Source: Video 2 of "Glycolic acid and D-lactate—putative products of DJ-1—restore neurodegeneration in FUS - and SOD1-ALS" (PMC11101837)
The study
The authors grow spinal motor neurons from iPS cells of ALS patients and healthy donors, and test what two small metabolites, glycolic acid (GA) and D-lactate (DL), do to organelles in the axons.

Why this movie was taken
It compares lysosomes in control (Ctrl) and FUS-mutant axons under different treatments. Neurons were grown 21 days in microfluidic chambers, whose narrow channels admit axons, and treated for 24 h at both ends. Lysotracker Red marks lysosomes, shown in a blue-to-white colour table (brighter is whiter). Rows, top to bottom: Ctrl Mock (water only), FUS Mock, FUS + GA 20 mM, FUS + DL 20 mM, FUS + GA & DL (1 mM each). Left column: distal channel end; right: proximal end, nearer the cell bodies. Each panel is one channel, typically holding a bundle of 5–20 axons, so single axons cannot be told apart. The yellow outline is an added annotation. The clock runs 0 to 119.4 s, about 0.6 s per frame in this file. Scale bar 10 µm.

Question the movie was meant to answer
How do lysosomes move in each condition, and does this differ between the distal and proximal ends?

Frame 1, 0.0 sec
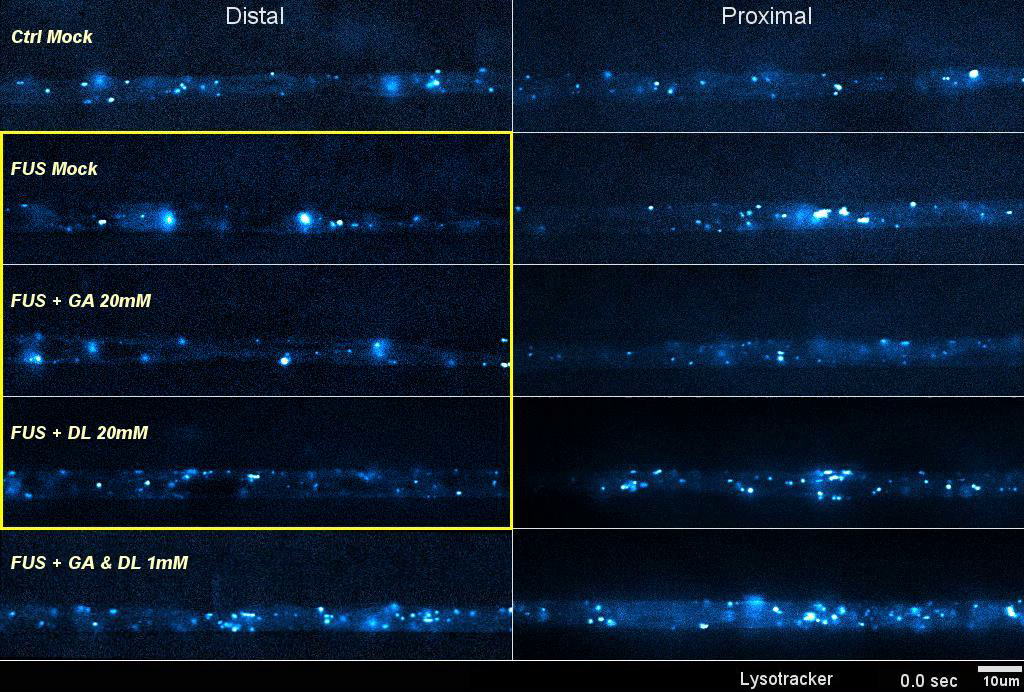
Each channel holds a bundle of motor axons whose acidic organelles concentrate Lysotracker, a weak base trapped at low pH. The bright puncta are therefore lysosomes, probably along with late endosomes and autolysosomes. In axons generally, microtubules point their plus ends outward. Kinesins carry these organelles toward the tip, while dynein returns them, maturing and loaded with cargo, to the cell body. Both motors consume ATP, and the distal axon, far from the soma, depends heavily on this traffic. Earlier work on FUS-mutant motor neurons described distal trafficking defects. The experiment asks whether GA and DL, products of the DJ-1 and glyoxalase pathways reported to support mitochondria, restore movement.

At the start, every bundle retains acidic organelles at both ends, but their arrangement differs. Distal control axons carry scattered small puncta; distal FUS Mock axons have fewer, plus two large glowing bodies, possibly axonal swellings or clustered organelles. Distal FUS + GA looks similarly sparse, whereas DL and the 1 mM combination show many small puncta. Proximally, FUS Mock axons still contain bright lysosomes, some clustered; GA axons are dimmer, and the combination is densely filled. Axon number per channel could explain some of these differences, and a single frame cannot reveal which lysosomes are moving.

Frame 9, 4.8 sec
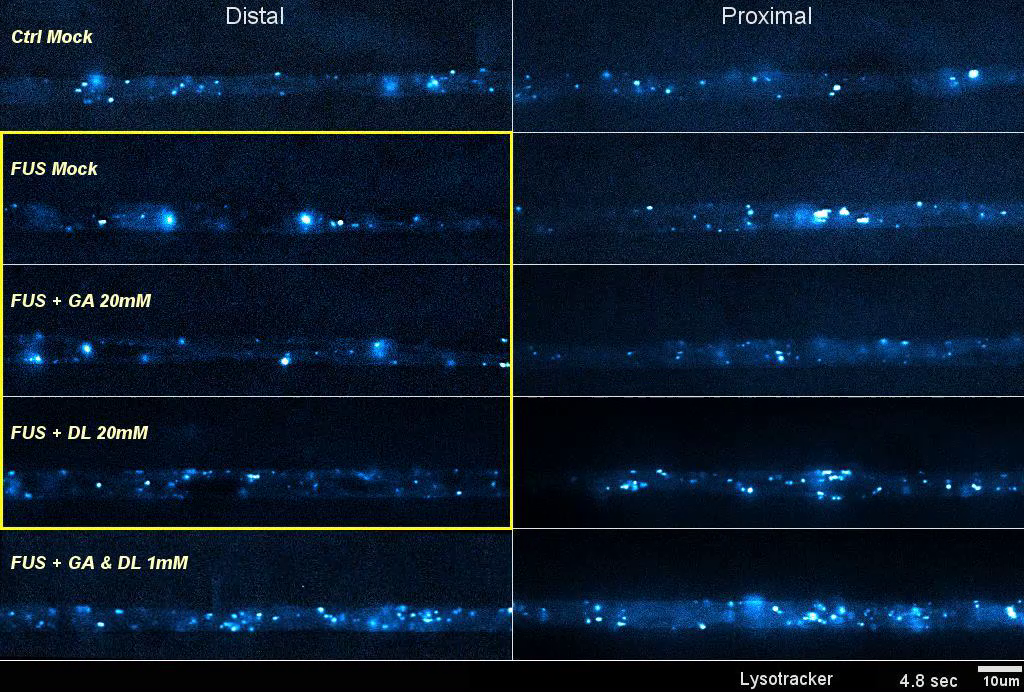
Most lysosomes stay parked over these five seconds, in control as well as FUS axons, so a stationary lysosome is not in itself a sign of disease. Against this background, motors carry a few. In the distal control bundle, one punctum slides about 7 µm at roughly 1.3–1.5 µm/s, a speed that fits motor-driven transport rather than diffusion. A proximal control lysosome covers about 4 µm in the opposite direction.

The distal combination bundle is not still either: one lysosome leaves its site after about 2 s and has already advanced about 3 µm. Distal FUS Mock lysosomes hold position, including the two large bodies, as swellings or trapped clusters would; the exception is one small punctum that slides about 2 µm toward the outer edge of the field. Distal DL lysosomes do not move. Distal GA axons are nearly as still, apart from one organelle that sharpens and shifts about 1 µm, which may partly be a focus change.

Near the cell bodies, a FUS Mock lysosome runs about 6 µm in 3.6 s, near 1.6 µm/s, into the edge of the fixed bright cluster, so movement there is not abolished. This interval is too short to judge rescue.

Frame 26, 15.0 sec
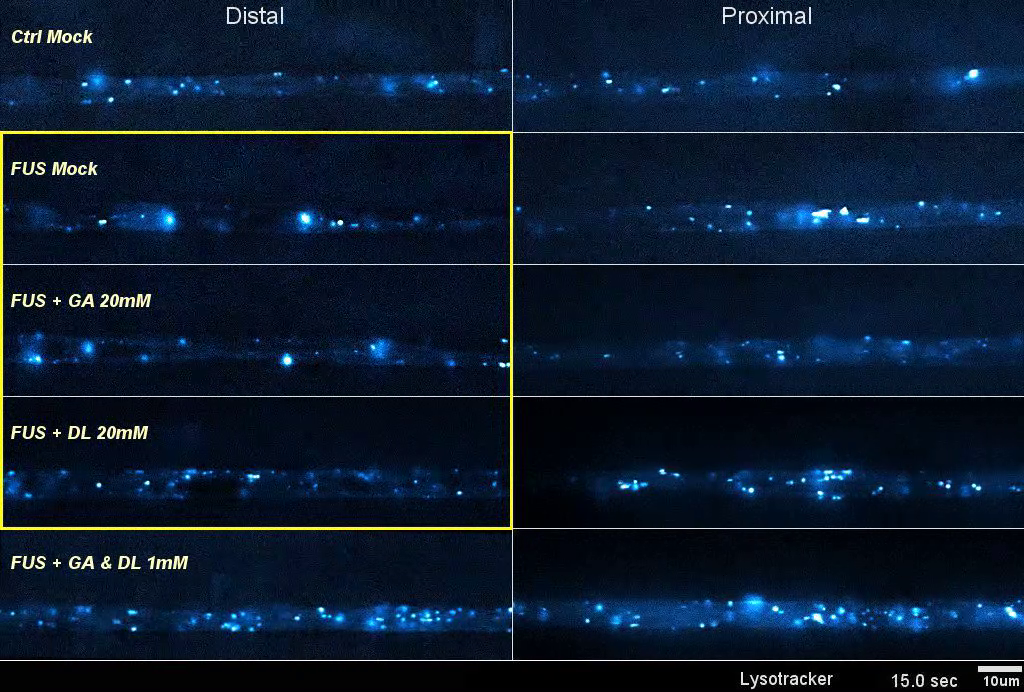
Motor-driven transport runs in distal FUS axons given both metabolites. In the combination bundle, one lysosome slides about 11 µm between 2.4 and 8.4 s, near 1.9 µm/s; a second covers about 8 µm more slowly, near 0.7 µm/s, and a third about 5 µm, all toward the same end, while neighbouring bodies stay put. That is control-like movement: in the distal control bundle the earlier traveller continues past a diffuse acidic body. Distal FUS Mock, GA and DL lysosomes remain almost exactly in place, apart from the small Mock punctum finishing its slide by about 7 s.

Near the cell bodies, FUS motors work with GA too. One lysosome holds its place until about 6.6 s, slides roughly 4 µm by 11.4 s and stops, while a fainter one crosses about 14 µm at 1.8 µm/s in the opposite direction. Opposite runs rule out drift of the bundle. Stops could mean that motors detached, opposing motors engaged or the organelle tethered. Kinesin or dynein cannot be assigned, since the orientation within the panel is not stated. The clusters in proximal FUS Mock and DL axons persist. Proximal runs cannot be credited to GA, because untreated axons there also move lysosomes.

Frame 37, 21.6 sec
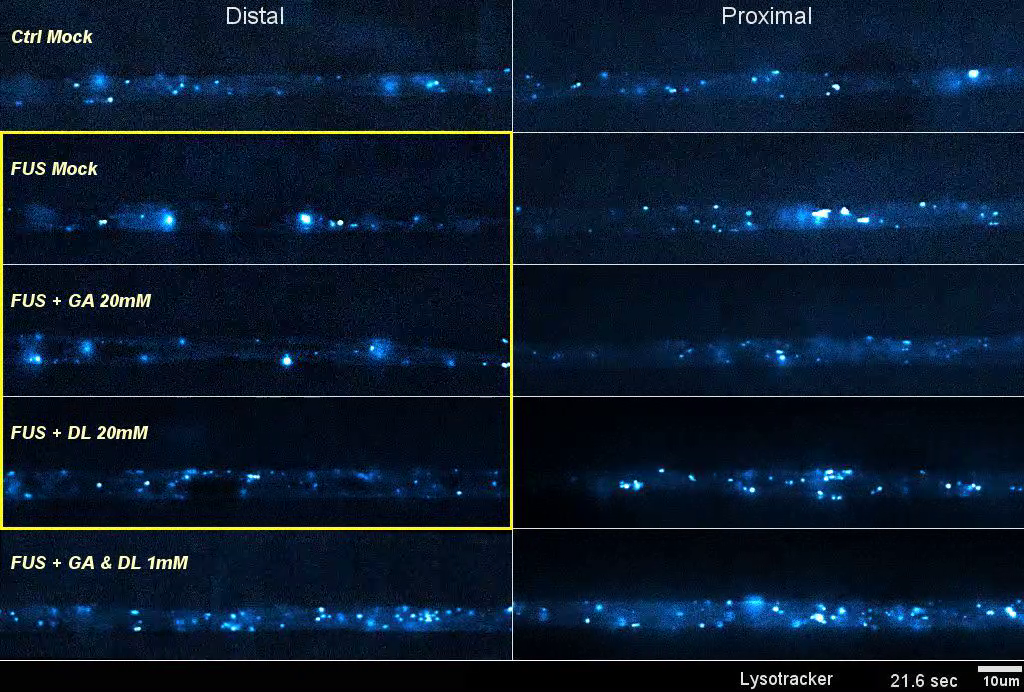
Distal lysosomes keep travelling in FUS axons treated with the combination. One organelle leaves a stationary group at about 17 s and runs roughly 10 µm by 21.6 s, near 2 µm/s, along a stretch with few others, so its identity is secure. Motors there pull at full speed, whereas distal FUS Mock, GA and DL lysosomes again barely move.

Near the cell bodies, motors also carry single lysosomes out of groups. Under DL, two puncta begin almost side by side; one stays parked while the other moves steadily away, about 4 µm in 6.6 s, or roughly 0.6 µm/s. The stationary partner rules out drift of the bundle, and the slow pace may reflect drag, brief pauses or opposing motors. The main cluster nearby stays put. In the proximal combination bundle, a lysosome covers about 9 µm at more than 1 µm/s.

Control axons keep exchanging cargo: a proximal lysosome slides about 6 µm in under 5 s, then stops beside a parked one. FUS axons look stiller distally than proximally, and neither 20 mM treatment has visibly changed this; the combination bundle breaks the pattern.

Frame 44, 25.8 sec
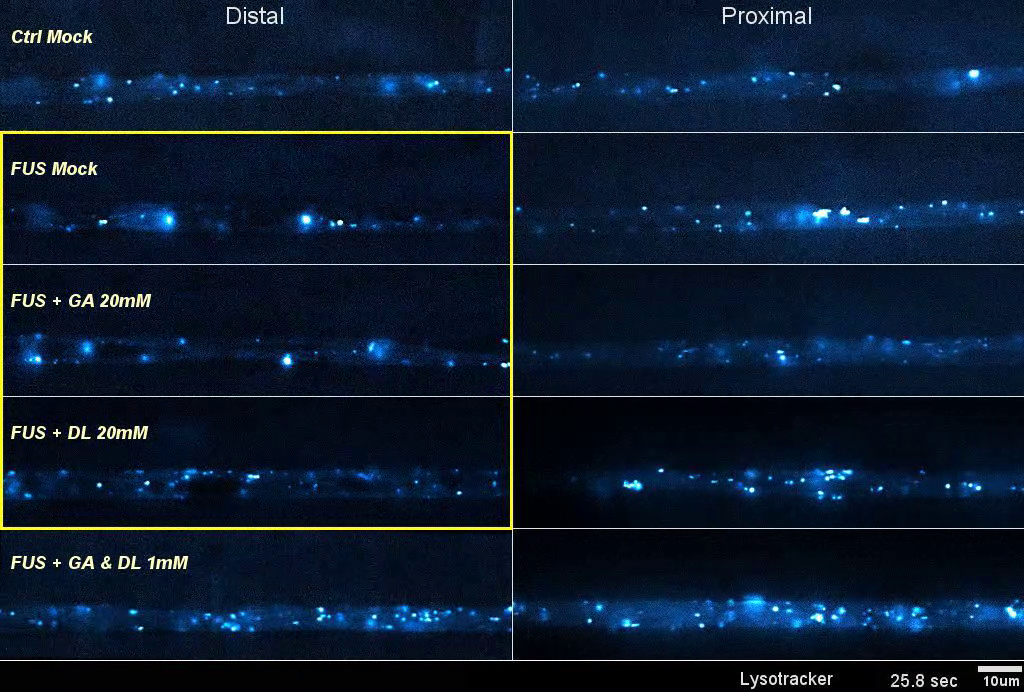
Distal lysosomes in combination-treated FUS axons make sustained runs. The organelle already travelling adds about 8 µm in 4 s, so it has covered some 17 µm at an average of 1.9 µm/s without a long stop, and another fast, fainter one moves about 7 µm toward the same end. Distal FUS Mock, GA and DL lysosomes stay parked.

Proximal FUS axons move lysosomes even without treatment. In FUS Mock, one leaves its site beyond the large cluster at about 23 s and advances some 3–4 µm near 1 µm/s, while the cluster stays fixed. The trapping therefore looks local, though the moving organelle may lie in a neighbouring axon. Under DL, a small punctum runs about 4 µm at 1 µm/s past parked ones, and the main cluster persists; faint GA puncta shift as well.

Proximal control axons also carry cargo: one lysosome begins a run of nearly 3 µm in 4.2 s. FUS axons are thus not globally unable to power transport. Reduced motor engagement, local energy shortage or tethering could each explain the stillness of distal Mock, GA and DL lysosomes, and whatever holds them is not holding those in the combination bundle.

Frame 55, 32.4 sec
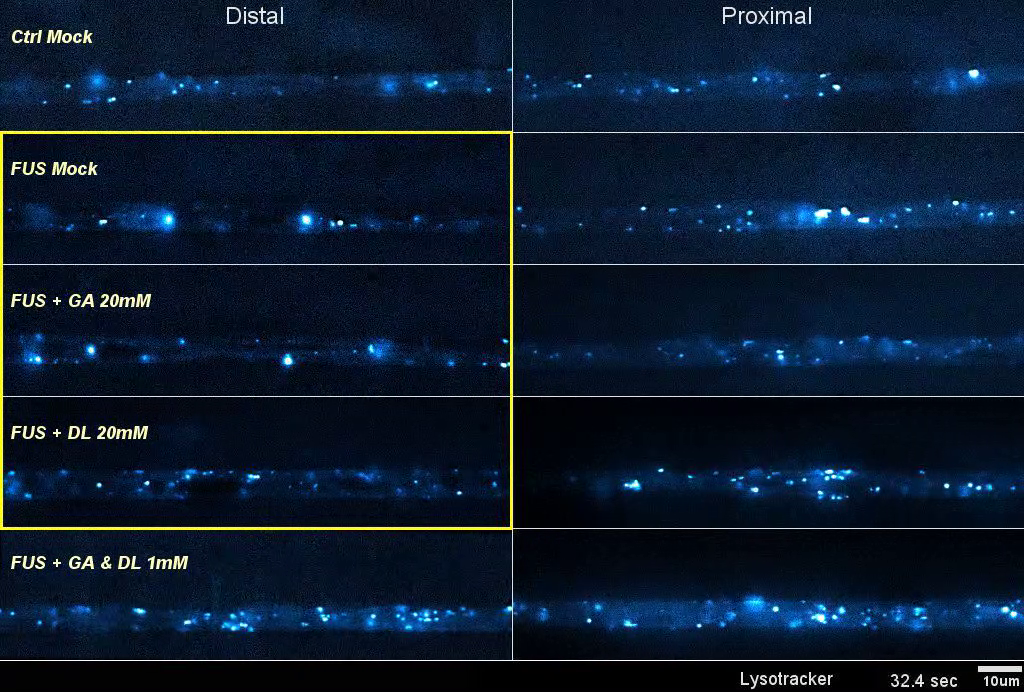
Motors pull single lysosomes past stationary neighbours at both ends of control and combination-treated axons, but only proximally in the other FUS bundles. In the distal combination bundle, one lysosome leaves a parked partner at about 26 s and runs about 10 µm by 32.4 s, near 1.6 µm/s; a second advances about 6 µm behind it.

Near the FUS Mock cell bodies, the lysosome beyond the large cluster slows to roughly 0.4 µm/s over about 2.5 µm, as pauses or drag would cause, while another elsewhere covers about 5 µm near 1 µm/s. The cluster stays fixed. Under proximal GA, a lysosome leaves a parked one and advances about 4 µm, near 0.6–0.7 µm/s. Under DL, several make moves of 4–5 µm.

Control axons keep trading cargo: the proximal lysosome that had just started adds about 6 µm at 0.8 µm/s, and a distal one slows to a stop.

Distal FUS Mock and DL lysosomes stay parked. One distal GA body tightens into a compact spot and shifts about 1 µm, as before. Tethered wobble or movement through focus is more likely than transport, since the spot never leaves its site.

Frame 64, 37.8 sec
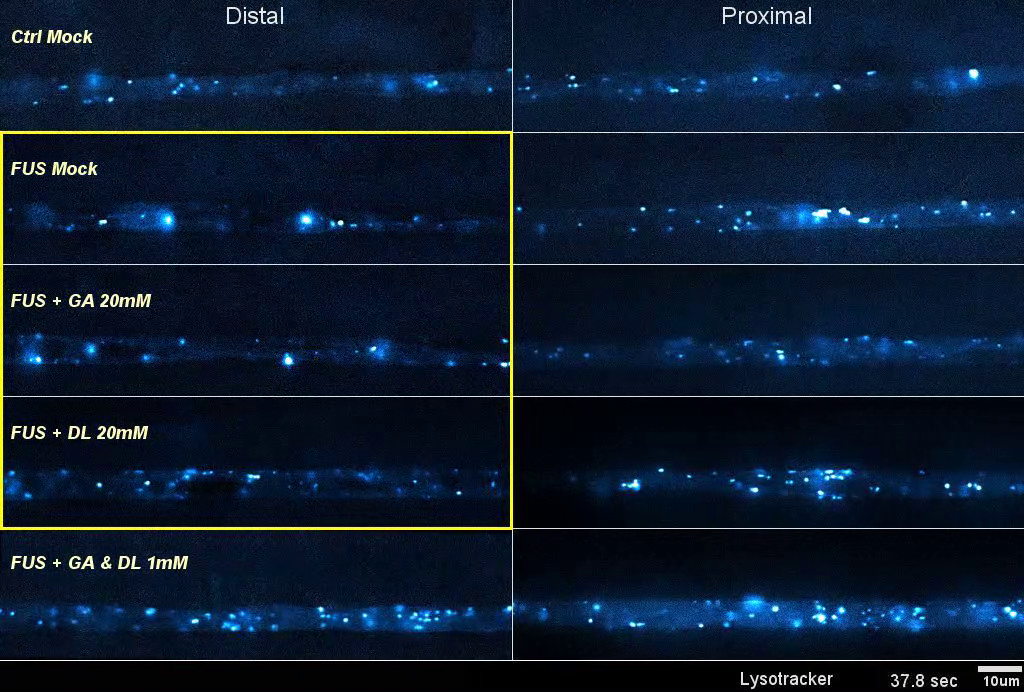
Control axons keep moving lysosomes at both ends. Proximally, the lysosome that had been advancing passes its parked neighbours and continues about 11 µm in 5.4 s, near 2 µm/s overall, a fast motor-driven run that can be followed almost frame by frame.

FUS axons near the cell bodies also make real runs. In Mock, a lysosome beyond the fixed cluster travels about 6 µm at more than 1 µm/s. Under DL, one covers about 5 µm near the end of the field, and another draws about 2 µm closer to its neighbours and stops; under GA, the organelle that had been advancing is now parked. Such stop-and-go motion suggests repeated motor detachment, opposing motors or tethering.

Distal FUS Mock and DL lysosomes remain in place, and the compact distal GA spot changes sharpness without leaving its site, supporting wobble or focus change over transport. The distal combination bundle is again mobile: one lysosome runs about 7 µm at 1.3 µm/s, and another ends a long run, then turns back. The reversal suggests that both kinds of motor can act on one organelle, because diffusion would not give such steady travel either way.

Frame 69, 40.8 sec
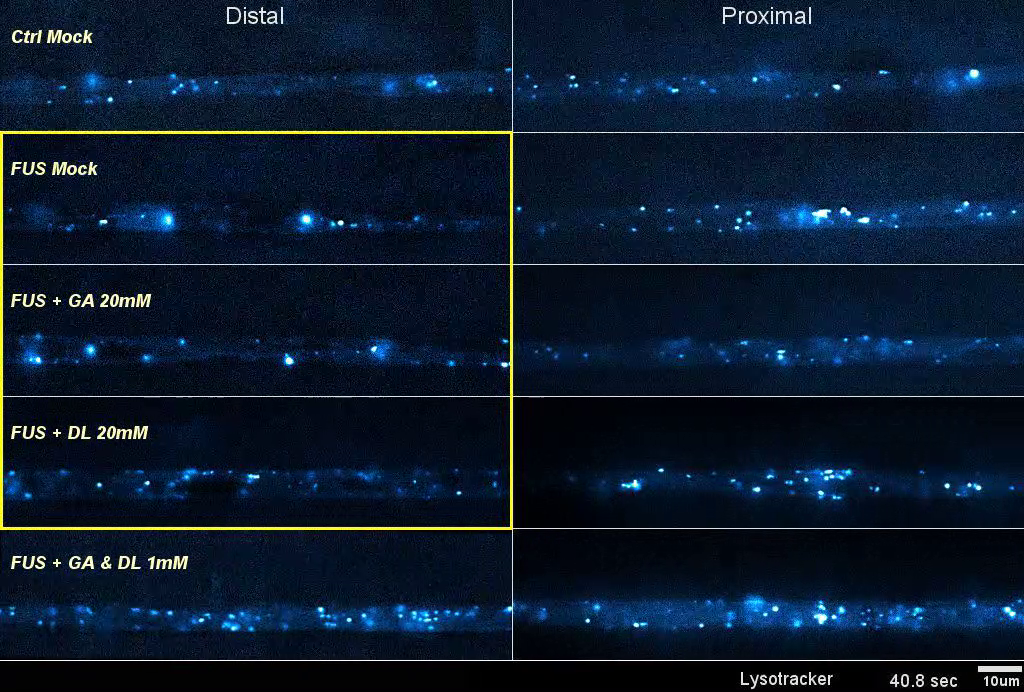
Lysosomes are being hauled in control and FUS axons alike near the cell bodies. The control lysosome that had just made a fast run now advances about 3 µm in 3 s, close to 0.9 µm/s, while the bright neighbour it passed stays put. It has slowed, as changing motor engagement or drag could cause.

Proximal FUS Mock axons move cargo at least as far. One lysosome beyond the fixed cluster adds about 5 µm in these 3 s, and another, well away on the other side, leaves a pause and travels about 4 µm, both above 1 µm/s. Under GA two lysosomes advance 3–4 µm. Under DL, a lysosome creeps roughly another 1–2 µm past its parked neighbours, so its earlier stop was probably a pause.

Distal FUS Mock, GA and DL lysosomes hold their sites, the two large Mock bodies included. In the distal combination bundle, two lysosomes slide side by side over about 4 µm each, at 1.2–1.5 µm/s and toward the same end as earlier runs there. Two steady runs at once on a short stretch indicate that motors and tracks are working in those distal axons.

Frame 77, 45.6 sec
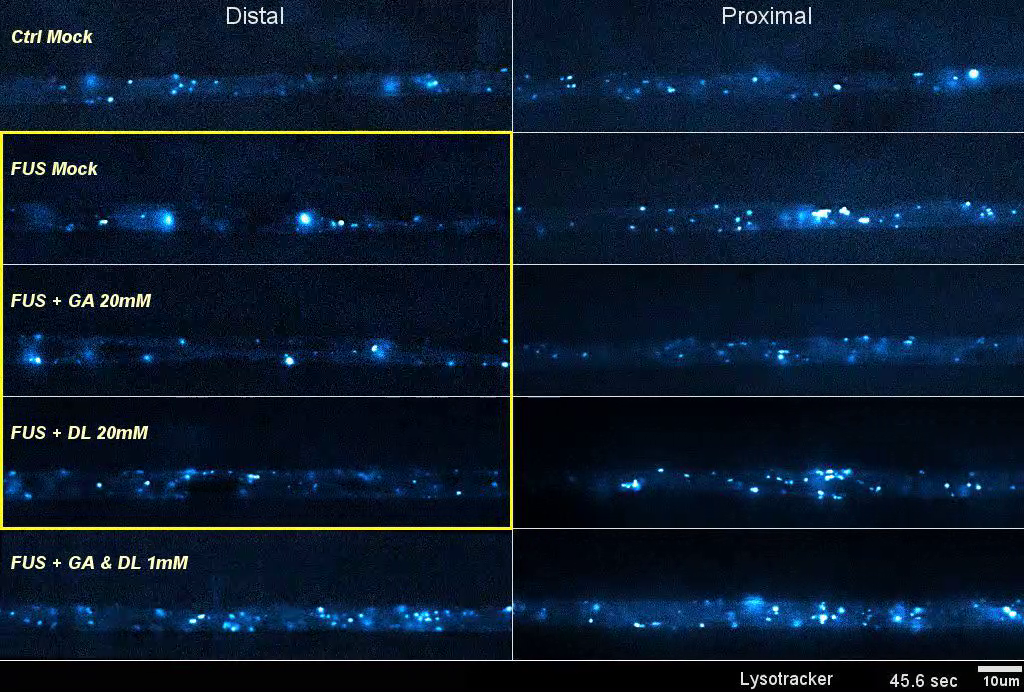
Control axons near the cell bodies are sustaining a long motor-driven run. The lysosome that had been gliding continues in the same direction for another 7 µm, averaging about 1.4–1.5 µm/s against 0.9 µm/s before. Parked bright neighbours stay fixed, ruling out bundle drift. Such acceleration could reflect stronger motor engagement or release from drag or a tether.

Proximal FUS Mock axons match it. Two lysosomes on either side of the fixed cluster each travel about 7 µm, near 1.4 µm/s, and a third moves about 5 µm, so untreated FUS axons at this end retain fast transport. Under GA, one lysosome runs about 7 µm in the opposite direction to most, near 1.9 µm/s, and another advances a few micrometres; under DL, one covers about 5 µm toward the persistent cluster.

Distal FUS Mock and DL lysosomes remain parked. One compact distal GA spot fades into a diffuse glow at the same site, more consistent with defocus or wobble than departure. In the distal combination bundle the two side-by-side runners finish runs of about 6 µm each, comparable with control runs.

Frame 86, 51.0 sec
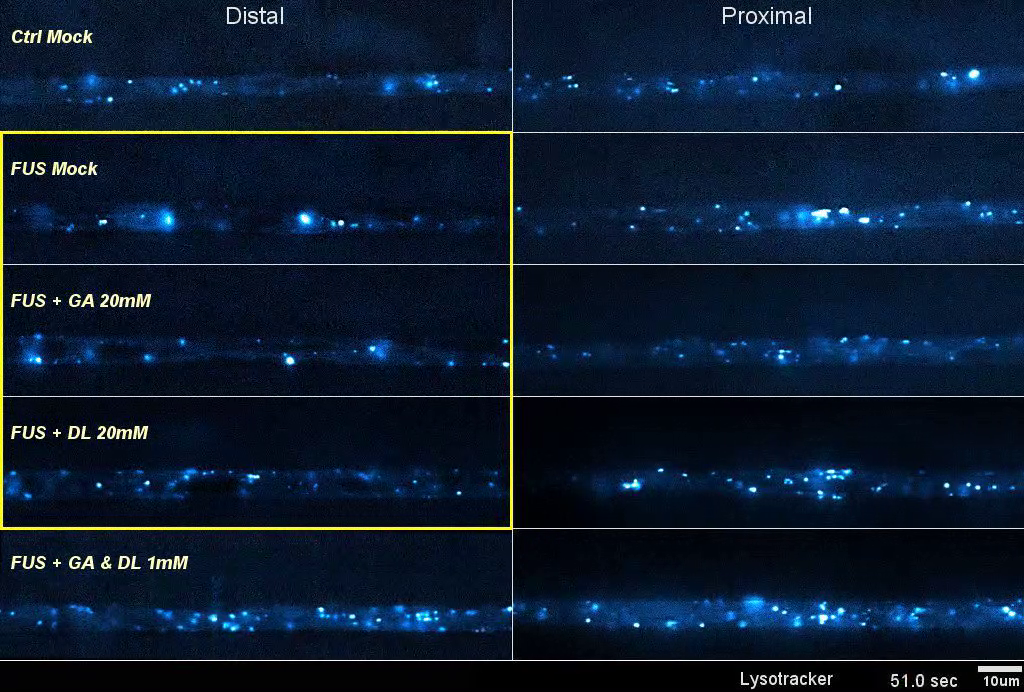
Long-distance transport continues in proximal control axons. The lysosome under way for some 25 s adds about 5–6 µm, near 1 µm/s, and draws up within several micrometres of the large fixed body, so the bright punctum now near that body is the same traveller. Distally, a control group of small puncta rearranges.

Stop-and-go transport continues near the FUS cell bodies. In proximal DL axons, one lysosome draws away from a short row of parked puncta, covering 2–3 µm at up to 1 µm/s, while its neighbours and the main cluster hold still; motors have probably engaged this organelle alone. In proximal Mock, a lysosome beyond the cluster completes a further stretch of its run, whereas the cluster stays fixed. The brighter GA puncta stay mostly parked, and in the combination two lysosomes start along the same axon stretch almost together.

Distal FUS Mock, GA and DL lysosomes keep their sites. In the distal combination bundle several move at once: three advance 5–6 µm each within the interval, one of them from a close pair at about 1 µm/s. This is motor activity of a kind absent from the other distal FUS bundles.

